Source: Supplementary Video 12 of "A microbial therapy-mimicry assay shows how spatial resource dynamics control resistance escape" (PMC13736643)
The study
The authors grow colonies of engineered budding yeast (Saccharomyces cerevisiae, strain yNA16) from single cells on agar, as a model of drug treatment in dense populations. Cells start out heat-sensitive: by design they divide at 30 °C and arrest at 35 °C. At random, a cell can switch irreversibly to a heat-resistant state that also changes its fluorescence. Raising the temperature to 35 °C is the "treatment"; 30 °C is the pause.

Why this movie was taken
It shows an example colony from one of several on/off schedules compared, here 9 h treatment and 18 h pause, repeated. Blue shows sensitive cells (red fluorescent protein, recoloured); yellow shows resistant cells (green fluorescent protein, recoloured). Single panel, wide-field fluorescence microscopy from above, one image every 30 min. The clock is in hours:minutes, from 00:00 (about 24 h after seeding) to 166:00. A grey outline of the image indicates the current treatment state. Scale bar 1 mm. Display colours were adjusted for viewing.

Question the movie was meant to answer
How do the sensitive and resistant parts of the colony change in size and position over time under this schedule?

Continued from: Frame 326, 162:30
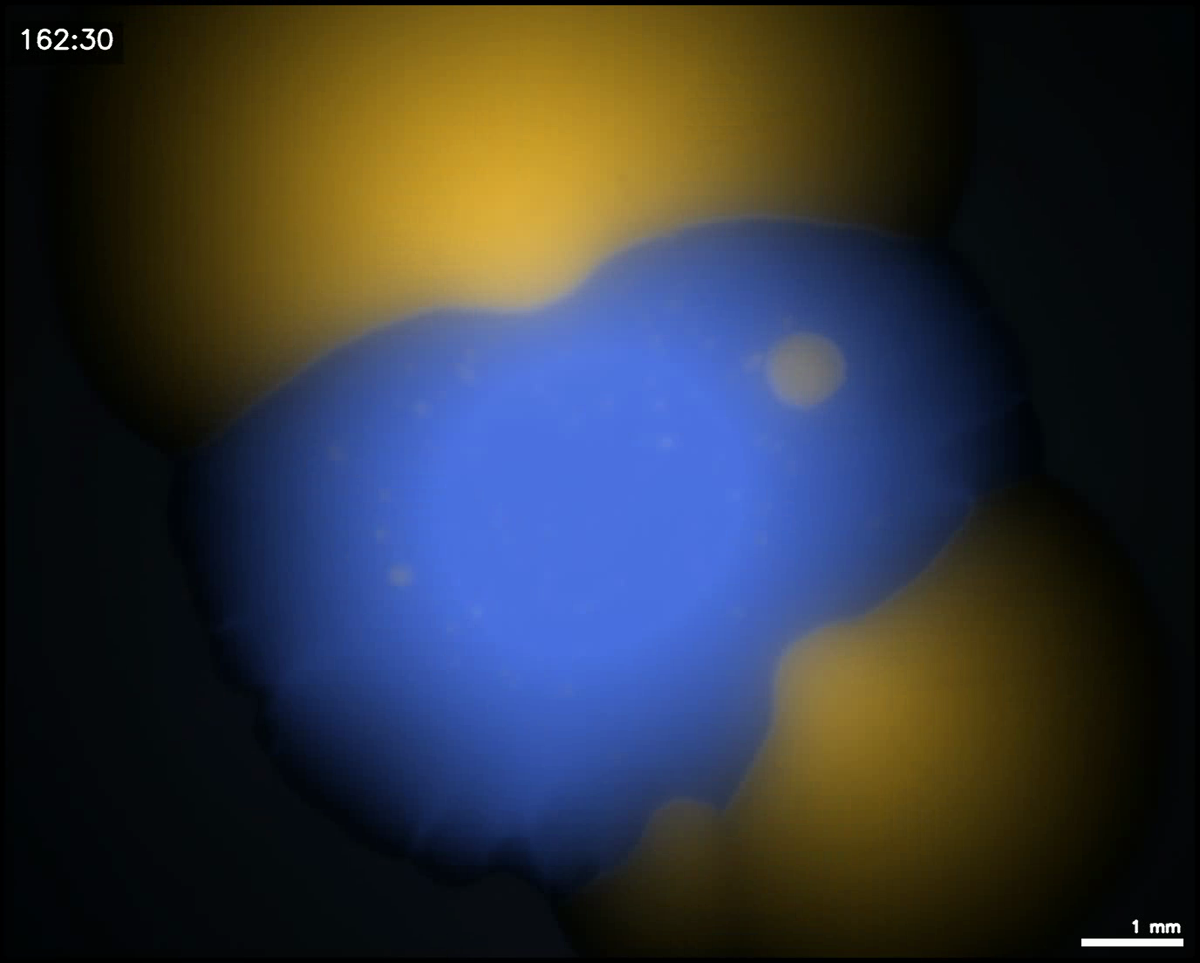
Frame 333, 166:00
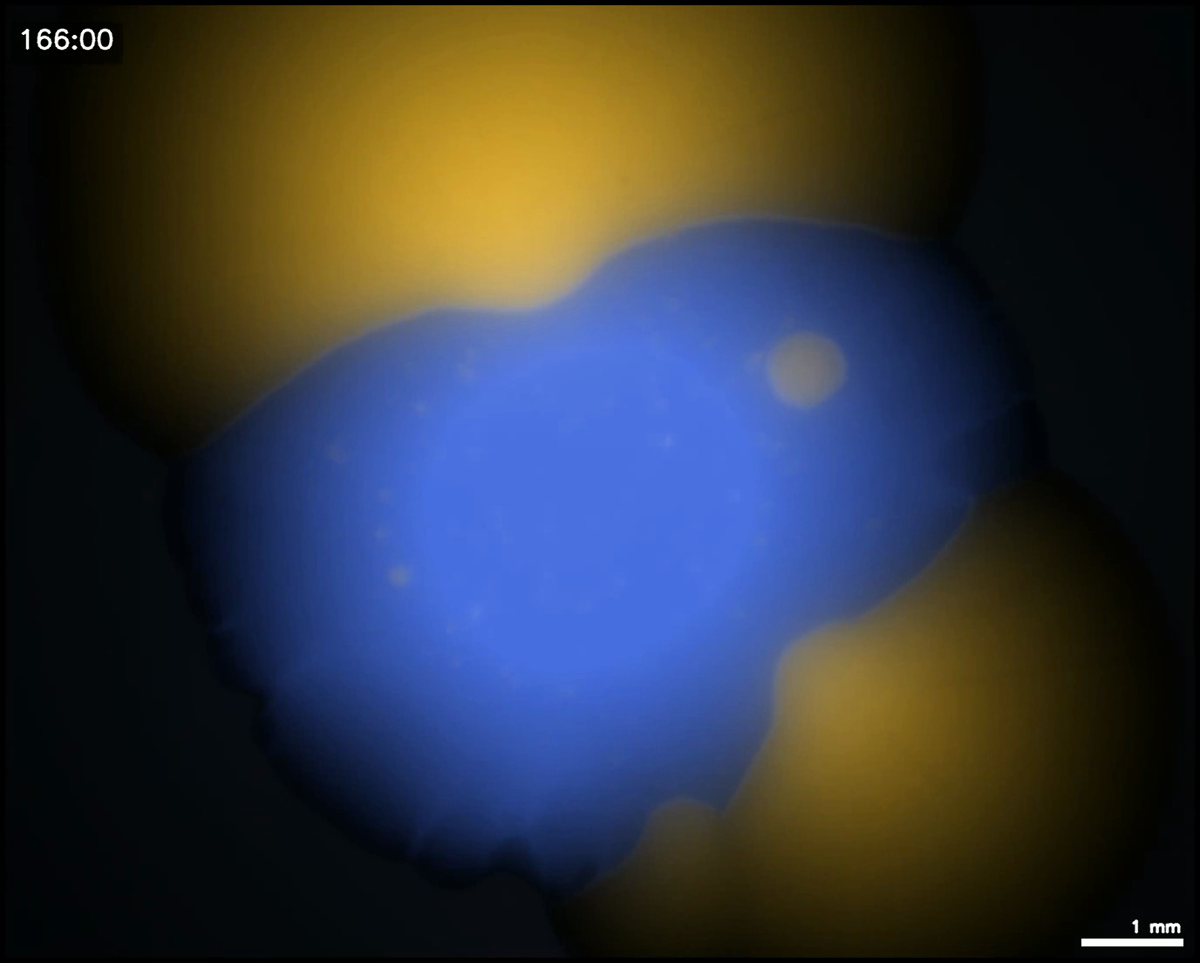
As the movie ends, the sensitive population has entered another post-heat stall while resistant cells keep taking open agar. With no heat outline, the sensitive free edge gains only about 0.04 mm in 3.5 h, roughly 0.01 mm per hour and near the measurement limit, but matching the slow start of earlier pauses. The large resistant clone widens by only 0.1–0.2 mm, to about 9.3 mm, or roughly 0.02 mm per hour per flank, while the second advances about 0.03. The large clone may thus be slowing further, though so short an interval cannot settle it. Deep borders stay nearly fixed, and the buried clone remains near 0.75 mm.

In this colony, the schedule has left sensitive cells holding the centre and two separate stretches of rim, with resistant clones controlling the rest. Long pauses did not restore containment, probably because recovery took up most of each one. Yet sensitive cells still enclosed one resistant lineage that lost edge access and hid another from view. One colony cannot show how often either outcome occurs.

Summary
Temperature controls sensitive-cell growth, while access to open agar largely determines whether a resistant clone can exploit its advantage. Until about 21:00 sensitive cells expanded a round colony at 0.07 mm per hour, from 1 to 4 mm. Their edge then responded late to each 9 h heat (first at 18:00–27:00): it slowed only after several hours, stalled mostly during the first 10–14 h of each pause, recovered slowly, and grew fastest early in the next heat. Each regrowth was weaker than the last.

Resistant cells at the rim grew through these stalls. One clone, faint by 23:30, had escaped by 44:30, was 1.9 mm wide at 53:30 and 9.3 mm at 166:00. A second broke out by 75:30. A third, faint at the rim from about 93:00, bulged by 113:00 and met the second at about 119:30. Their deep borders hardly moved, so competition was settled at the front. One clone, just behind the rim, was enclosed by recovering sensitive cells and reached only about 0.75 mm. Another, near the opposite flank, faded from view after 48:00 beneath a bright streak of sensitive cells. Later, resistant fronts also slowed, probably through nutrient depletion or drying agar.

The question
The sensitive part grew in slow, delayed steps. It kept the colony's centre but lost rim, ending with two separate stretches of edge. The resistant part grew from small foci into three escaped clones that spread outward and around the sensitive flanks, plus a buried clone and many tiny interior specks that stayed confined, though at least one grew slowly, to about 0.2 mm.

For position, the movie answers this clearly in one colony: compare 53:30, 102:30, 135:30 and 166:00. For size it answers only partly. The largest clone's tip leaves the field at about 85:00, and lower resistant edges are cut off at 166:00, so total resistant area cannot be measured. Single example colonies in the study's other movies suggest a trend: no escape without treatment (to 86:30), one large resistant bulge with 4 h heat (to 146:00), and several, with interior clones also expanding, under continuous heat. They cannot give frequencies.

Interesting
1. Sensitive growth runs out of phase with treatment, with the stall falling in the pause. Under continuous heat the front slows along almost the same course and stops by about 33 h, so the first hours of pause change little. Slow arrest and recovery could help resistant cells escape. I am confident of the lag, not its cause: agar warming, completion of cell cycles and continued enlargement could contribute. Log agar temperature and image single edge cells through the switches.

2. The resistant fronts slowed from about 0.05 to 0.03 mm per hour, although these cells tolerate heat. An untreated sensitive colony also slows, from about 0.07 to 0.04 mm per hour by 80 h, and models of dense colonies predict such slowing from nutrient depletion [PMC12919227]. A shared limit is therefore likely, and may explain much of the weakening sensitive regrowth. I am moderately sure. Vary glucose, agar depth and humidity, and grow a resistant-only colony as a control.

3. Bright radial streaks of the sensitive reporter appear by 53:30, one of them across a small resistant clone that then fades, and some later lead to rim indentations (102:30, 135:30). They may be slower lineages retaining more mature protein, heritable expression variants, or thicker folds. I am unsure. Sample streaks and neighbouring sectors, regrow them, and compare fluorescence, growth rate and genome; measure local thickness by confocal imaging.

